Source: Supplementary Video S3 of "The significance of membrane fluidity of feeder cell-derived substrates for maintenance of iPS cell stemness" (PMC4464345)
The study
The authors treat mouse embryonic fibroblasts (MEFs), used as feeder cells for mouse iPS cells, with mitomycin C or fix them for 10 min with 2.5, 5, 10 or 14% formaldehyde, and compare the mobility of a membrane protein with how well the cells work as feeders.

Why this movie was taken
It appears to belong to the single-molecule imaging set. MEFs transiently expressing EGFR-GFP (monomeric GFP) are viewed by TIRF microscopy (488 nm laser, 60x NA 1.49 objective, EM-CCD camera, 25 °C); bright spots on the basal membrane report single EGFR-GFP molecules. The caption gives no condition. There are five videos and five conditions, so the third may be 5% formaldehyde, but this is a guess from order. Images were acquired every 30.5 ms; whether the file keeps every frame, and its playback speed, are not stated. No scale is given. The green strip at the right edge is not explained. Single panel, greyscale.

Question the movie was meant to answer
How much, if at all, do individual EGFR-GFP molecules move in the plasma membrane of MEFs treated this way?

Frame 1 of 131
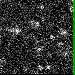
The fibroblast's basal plasma membrane holds a sparse population of EGFR-GFP receptors, roughly ten of which rise above the noise as separate spots. EGFR crosses the membrane once, with a ligand-binding domain outside and a kinase domain inside. In living cells it typically diffuses laterally (about 0.16 µm²/s for unstimulated EGFR-GFP in CHO cells [PMC6076334]), slowed or briefly trapped by the cortical actin meshwork, by receptor partners and by clathrin-coated pits. Formaldehyde bridges amine groups, mainly lysines, on neighbouring proteins, so fixation could tie the receptor to other membrane proteins, to the cortex or to extracellular matrix. It does not always succeed: after 1% formaldehyde alone, more than 70% of the receptor LYVE-1 stayed mobile in endothelial cells [PMC5051640]. The movie tests how completely this treatment, whose identity is not stated, stops receptor motion.

At this moment the receptors are unevenly scattered. Some spots are compact, as expected for single molecules; others are broader, uneven patches, which could be several receptors close together, a molecule that moved during the exposure, or GFP in a vesicle just above the membrane. Noise makes these hard to separate. One frame cannot show mobility: immobilised receptors should keep their positions until they bleach or blink, whereas free ones should wander within a few frames.

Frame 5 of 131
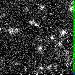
Most of the detectable EGFR-GFP receptors are staying where they were, which is what anchoring by cross-links would produce. The same spots persist through all five frames, and their centres shift by less than a spot's width, no more than noise would shift them. If every acquired frame was kept, this spans about 0.12 s. In living cells at typical EGFR diffusion rates, a free receptor would move roughly 0.3 µm in that time, about one spot width, so confined or slowly diffusing receptors are not yet excluded.

The two broad patches now each tend to resolve into a pair of maxima that keep their spacing. They are probably neighbouring receptors or small clusters held in place, which makes blur from a moving molecule less likely. One receptor signal near the right edge becomes faint and diffuse without a clear track leading away; blinking, noise or local movement could explain that. The other brightness changes look like photon noise and GFP flicker.

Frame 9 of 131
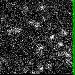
The receptors remain held at their sites, which strengthens the case for anchoring. The bright spots and both broad patches persist, with apparent shifts smaller than a spot and no shared direction. If no frames were dropped, about 0.24 s has passed since the start, when a typical free EGFR would have moved about 0.4 µm. That so many receptors stay put makes free diffusion of this group unlikely, though trapping in a small membrane compartment would look similar.

The receptor signal near the right edge that had faded returns within one frame at nearly the same place and stays, so GFP blinking or noise explains its loss better than departure. Another signal, at the upper right edge, is lost after frame 7 with no track leading inward. Blinking or bleaching could explain this, but at the border the receptor could also have left the field. The central receptor becomes dimmer and ragged without clearly moving, probably through low photon counts.

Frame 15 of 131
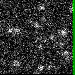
The receptors are still held in place, and the main change is in whether each GFP emits, not where it sits. The top receptor vanishes in frames 11 and 12, then returns at the same site from frame 13. A freely diffusing molecule would be unlikely to do that, whereas a blinking GFP on an anchored receptor would. The left pair also weakens around then and recovers in place, so a brief dip in signal may contribute. The right-hand receptor stays bright, but the receptor just below it falls to about half its brightness in frames 11 and 12 and largely recovers at its site from frame 13. In the central patch the left member is nearly dark in frames 12 to 14 while the right keeps emitting, as expected for two separate GFPs.

The lower central receptor's light is now centred almost half a spot width from where it was in the first frames. A short tether, or emission passing to a close neighbour, would explain so small a step. One signal at lower left strengthens at a fixed position and is clear by frame 15; it is probably a GFP leaving a dark state, because the dim left-edge signal emits alongside it in frames 12 to 14, which makes one moving receptor unlikely. About 0.43 s has passed if no frames were dropped, which further weakens free diffusion, but tight confinement would look the same.

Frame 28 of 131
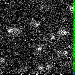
Most EGFR-GFP receptors are still anchored, and their GFPs keep flickering on and off in place. The two patches, the right-hand receptor and the lower pair keep their positions and spacing through frame 28. If every frame was kept, about 0.8 s has passed since the start, when a typical free EGFR would have moved roughly 0.8 µm, so free diffusion is now very unlikely for this group. The left patch nearly fades in frame 17 and is back in place by frame 19, and the central patch's left member goes dark in frames 21 and 22 and returns, which fits GFP blinking. The receptor just below the right-hand one drops out at frame 16 and stays dark through frame 28, with no departing track, so bleaching or a long dark state is likelier than escape.

The lower central receptor's light shifts by about half a spot width between frames 19 and 21, back to the site it held in the first eight frames. A return to an earlier site points to two preferred positions: two close neighbours emitting in turn, or one receptor hopping on a short tether. The lower-left receptor fades out after frame 26, and the left-edge signal brightens by frame 28 at the site where it has been dimly present, so these are two receptors. The top receptor dims in frames 27 and 28, through blinking or bleaching.

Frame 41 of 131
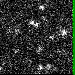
Most EGFR-GFP receptors are still anchored, now for about 1.2 s if every frame was kept, when a typical free receptor would have moved about 1 µm. The right-hand receptor, the lower pair and the lower central receptor keep their sites. The top receptor, nearly dark in frame 28, is back in place by frame 30, drops to noise in frame 35 and is bright again by frame 39. That favours GFP blinking on a fixed receptor over the bleaching I left open.

The central patch behaves like two emitters at fixed spacing: its left member dominates in frame 30, its right member in frame 39, and both are bright in frame 41. Independent blinking of two neighbouring receptors would explain this better than one receptor hopping between sites.

The left patch dims sharply in frame 41, and the receptor near the lower right edge fades from frame 39. Neither leaves a visible track; whether they are bleached or temporarily dark is open.

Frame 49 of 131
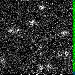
Most EGFR-GFP receptors are still anchored after about 1.5 s (if every frame was kept), and the changes are mainly in which GFPs emit. The left patch, which had dimmed in frame 41, is bright again by frame 44 at its old site, so its GFPs were temporarily dark rather than bleached. The receptor near the lower right edge likewise reappears near its site by frame 42 and is clear in frame 49. The top receptor drops close to noise in frames 44 and 45, then returns in place by frame 47.

In the central patch, the right member has nearly faded by frame 49 while the left still emits, as expected for two separate GFPs. The receptor between the lower central and right-hand ones is lost after frame 47 without a track, so blinking or bleaching is likely. The lower central receptor dims after frame 43, and from frame 45 its remaining light comes from the other of its two sites; this fits one of two close GFPs going dark, though a hop on a short tether remains possible.

The left-edge receptor, dark in frame 41, is bright from frame 46 at the site it has used since the start, so blinking explains it without a mobile receptor.

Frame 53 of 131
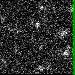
The EGFR-GFP receptors are still mostly anchored after about 1.6 s, if every frame was kept, and their GFPs again change more than their positions. The central patch gives the clearest case: its left member dominates in frame 49, light spans both sites in frame 50, and the right member dominates from frame 51. A receptor hopping sideways would look similar in these frames alone, but both sites were bright together in frame 41, so two fixed receptors blinking independently remains likelier.

The receptor near the lower right edge is nearly dark in frames 51 and 52 and bright again at its site in frame 53. The left patch fades from frame 52 without a track. The right-hand receptor brightens and broadens in frames 51 and 52, then weakens, perhaps because a neighbouring GFP emits briefly.

Weak signals appear from frame 51 at the upper right and upper left edges. These could be GFPs recovering or receptors entering the field, so a mobile minority is not excluded.

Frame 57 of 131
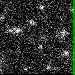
Most EGFR-GFP receptors remain anchored after about 1.7 s (if every frame was kept), and several GFPs switch on or off at fixed sites. The left patch, which had faded from frame 52, starts to recover in frame 54 and is bright by frame 57 with its two maxima at their old spacing, so neither member was permanently bleached.

The central patch switches back: its right member dominates in frame 53, both sites emit in frames 54 and 55, and the left dominates from frame 56. This again favours two fixed receptors blinking independently over one hopping, though a slow crossing could also spread light over both sites.

In the lower pair, the left member is lost after frame 53 while the right stays. A signal several spot widths to its left, clear in frames 56 and 57, has no connecting track and is probably another receptor. The weak signals at the upper edges stay near their sites, making passing mobile receptors less likely there.

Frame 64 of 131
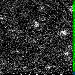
The EGFR-GFP receptors remain mostly anchored after about 1.9 s (if every frame was kept), and the central patch now gives better evidence that it holds two of them. Its left and right sites emit together from frame 58 through frame 62, then the left goes dark and only the right remains in frame 64. Light held at both sites for this long fits two fixed, independently blinking GFPs much better than the slow crossing of one receptor I left open.

The left patch also changes member by member: only its right site emits in frames 58 and 59, both do in 61 and 62, and the left outlasts the right in 63 before both sink close to noise. The lower central receptor goes dark in frames 58 and 59, returns in place by 61 and is lost again by 64. The receptor near the lower right edge drops out in frame 61 and is back at its site in 62. The top receptor weakens from frame 62. None leaves a track, so dark states or bleaching remain likelier than escape.

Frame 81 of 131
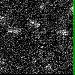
Most EGFR-GFP receptors are still anchored after about 2.4 s (if every frame was kept), when a typical free receptor would have moved about 1.4 µm. The right-hand receptor and the right member of the lower pair stay at their sites throughout, while the lower pair's left member remains dark.

The left patch, near noise in frame 64, emits from both sites by frame 67, mainly from the right in frame 70, is almost dark in 73 and shows both members again by 81. The central patch's left member is dark from frame 65 to 70, the whole patch sinks close to noise in 73, then both sites reappear. The top receptor is dark from frame 71 to 76 and returns by 81. Recovery at the old sites favours temporary dark states over bleaching. These dips overlap, but the receptors that stay bright argue against a field-wide signal loss.

The lower central receptor emits in frames 66 to 69, is dark or faint through 77 and flickers on in 78, so it is blinking at its site. The receptor near the lower right edge is not clearly recovered after frame 65, so bleaching is now more plausible; no departure track is visible.

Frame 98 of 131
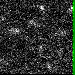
Most EGFR-GFP receptors are still anchored after about 3 s (if every frame was kept), when a typical free receptor would have moved about 1.5 µm. The clearest change is in the right-hand receptor, one of the steadiest emitters so far: it stays bright at its site through frame 93, then falls in one step to less than half its brightness and holds that weak level to frame 98. A single drop with no departing track is what one GFP going dark beside a dimmer emitter would produce, so a dark state or bleaching is likelier than escape.

The lower central signal recurs within about a spot width of the same place from frame 84 to 98, strengthening the case for a fixed, dim or blinking receptor. The top receptor, weak in 84, is bright again in place by 89. The central patch shows mainly its right member in 84, then light at both sites with changing balance.

The lower pair's left member, dark since frame 54, emits again at its old site in frames 93 to 96, after about 1.2 s. Its GFP was therefore in a long dark state rather than bleached. A dim signal on the other side of the pair in frame 92 is probably a further blinking receptor.

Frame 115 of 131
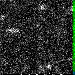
Most EGFR-GFP receptors are still anchored after about 3.5 s (if every frame was kept), when a typical free receptor would have moved about 1.7 µm. The right-hand receptor, nearly lost by frame 98, is clear again near its old site in 104, then sinks to noise in 107 and stays weak or absent. Its GFP was therefore probably in a dark state rather than permanently bleached at 98.

In the central patch, light returns in frame 104 after a near-dark 101 and 102, but from 107 only the right member emits, and by 115 it is faint. The lower central receptor is lost in 107, returns in place by 112 and is lost again.

The lower pair's left site, mostly dark in frames 97 to 103, emits in nearly every frame from 104 on, often together with its right neighbour. The signal farther left recurs in 101 and 112 at its earlier place. Such repeated sites are what fixed, blinking neighbours would give, although the signal farther left is dim.

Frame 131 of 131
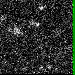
Most EGFR-GFP receptors remain anchored to the end, about 4 s after the start if every frame was kept, when a typical free receptor would have moved about 1.8 µm. The top receptor and the left pair sit within about a tenth of a spot width of where they began. The lower pair's two sites both emit in most frames, with the left stronger in 118 and 123 and the right in 120 and 128, which supports two fixed, independently blinking receptors over one hopping.

In the central patch, the right member is dark in frames 116 and 117, then persists with varying brightness, and the left returns in 130 and 131 after a dark phase of more than 20 frames. The left patch dims in 120 and recovers in place. The lower central receptor recurs at its site, so its earlier losses were not permanent bleaching. The right-hand receptor stays dark, apart from a faint neighbour beside it. The upper right edge signal brightens, then is lost from frame 124; it has gone out and returned at that site before, so blinking is likelier than exit.

Cross-linking would explain this stability, as would tight confinement. A small mobile fraction, especially of receptors too dim or fast to detect, remains possible, and the treatment is still unconfirmed.

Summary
EGFR-GFP receptors in the fibroblast's basal membrane stayed fixed in place for about 4 s (130 intervals of 30.5 ms, if every frame was kept). A freely diffusing EGFR would have moved about 1.6–1.8 µm (0.16 µm²/s is reported for EGFR-GFP in CHO cells [PMC6076334]). The top receptor and the members of the left and central pairs kept their average positions to about a tenth of a spot width from the first third of the movie to the last. Formaldehyde bridges between the receptor and neighbouring proteins, cortex or matrix would explain this.

What changed was mainly which GFPs emitted. Pair members switched on and off separately, as in the central pair in frames 49–64 (about 1.5–1.9 s), and often recovered in place; the lower pair's left member came back after about 40 dark frames (1.2 s). Some signals did not clearly return: the receptor just below the right-hand one from frame 16 (about 0.5 s), the one between the lower central and right-hand ones after frame 47 (1.4 s), the lower right one after frame 65 (2 s), and the right-hand one, which dropped in one step at frame 94 (2.8 s), brightened in frames 104–105 and then faded out. No departing track was visible, so long dark states or bleaching are probable.

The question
The individual receptors that can be followed barely move. Their displacement stops growing at about a quarter of a spot width, mostly localisation noise, and nearly every detected signal falls on the same roughly twenty sites throughout. The companion Video S4 shows that motion would have been seen: receptors there wander about two spot widths in 0.5 s. Frames 11–15 and 28–41 here show the top receptor disappearing and returning in place, and frames 41 and 58–63 show both central sites emitting together, which argues against one receptor hopping between them.

Confinement within less than a spot width (probably about 0.3 µm, with no scale given) is not excluded, and very fast or dim receptors would be missed. GFP stuck to the coverslip would look the same. The dose cannot be read from the movie: across the five videos mobility does not follow file order (S1 to S3 nearly fixed, S4 free, S5 mostly fixed with a few wandering receptors), so calling this one 5% formaldehyde is unsupported. In another receptor, LYVE-1, 1% formaldehyde alone left more than 70% mobile [PMC5051640], so immobility is not automatic after fixation.

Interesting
Three receptor pairs sit at spacings of about one and a half to two spot widths. This is too far apart for a dimer but could reflect a shared structure, such as an adhesion or clathrin plaque. Confidence is low, since chance could produce it. Pair-distance statistics over many cells, with paxillin or clathrin labelled, would test it.

The lower central receptor's light switched between two positions almost half a spot width apart: one in frames 1–8, the other in 10–20, back in 21–37, and the second again, more dimly, from frame 45 to the end. Isolated neighbours showed no such step. Two close GFPs emitting in turn would explain this, as would one receptor hopping on a short tether. Confidence in the two positions is fairly high, in the cause low. Localisation with a photostable dye, across fixative doses, would separate these.

Many receptors have dark periods lasting from a few frames to tens of frames before they recover. Reversible GFP dark states are fairly likely, though dim signals make individual durations uncertain, and they would cut tracks short and bias receptor counts. Varying laser power, and comparing fixed cells with purified immobilised GFP, would show whether light or fixation drives them.

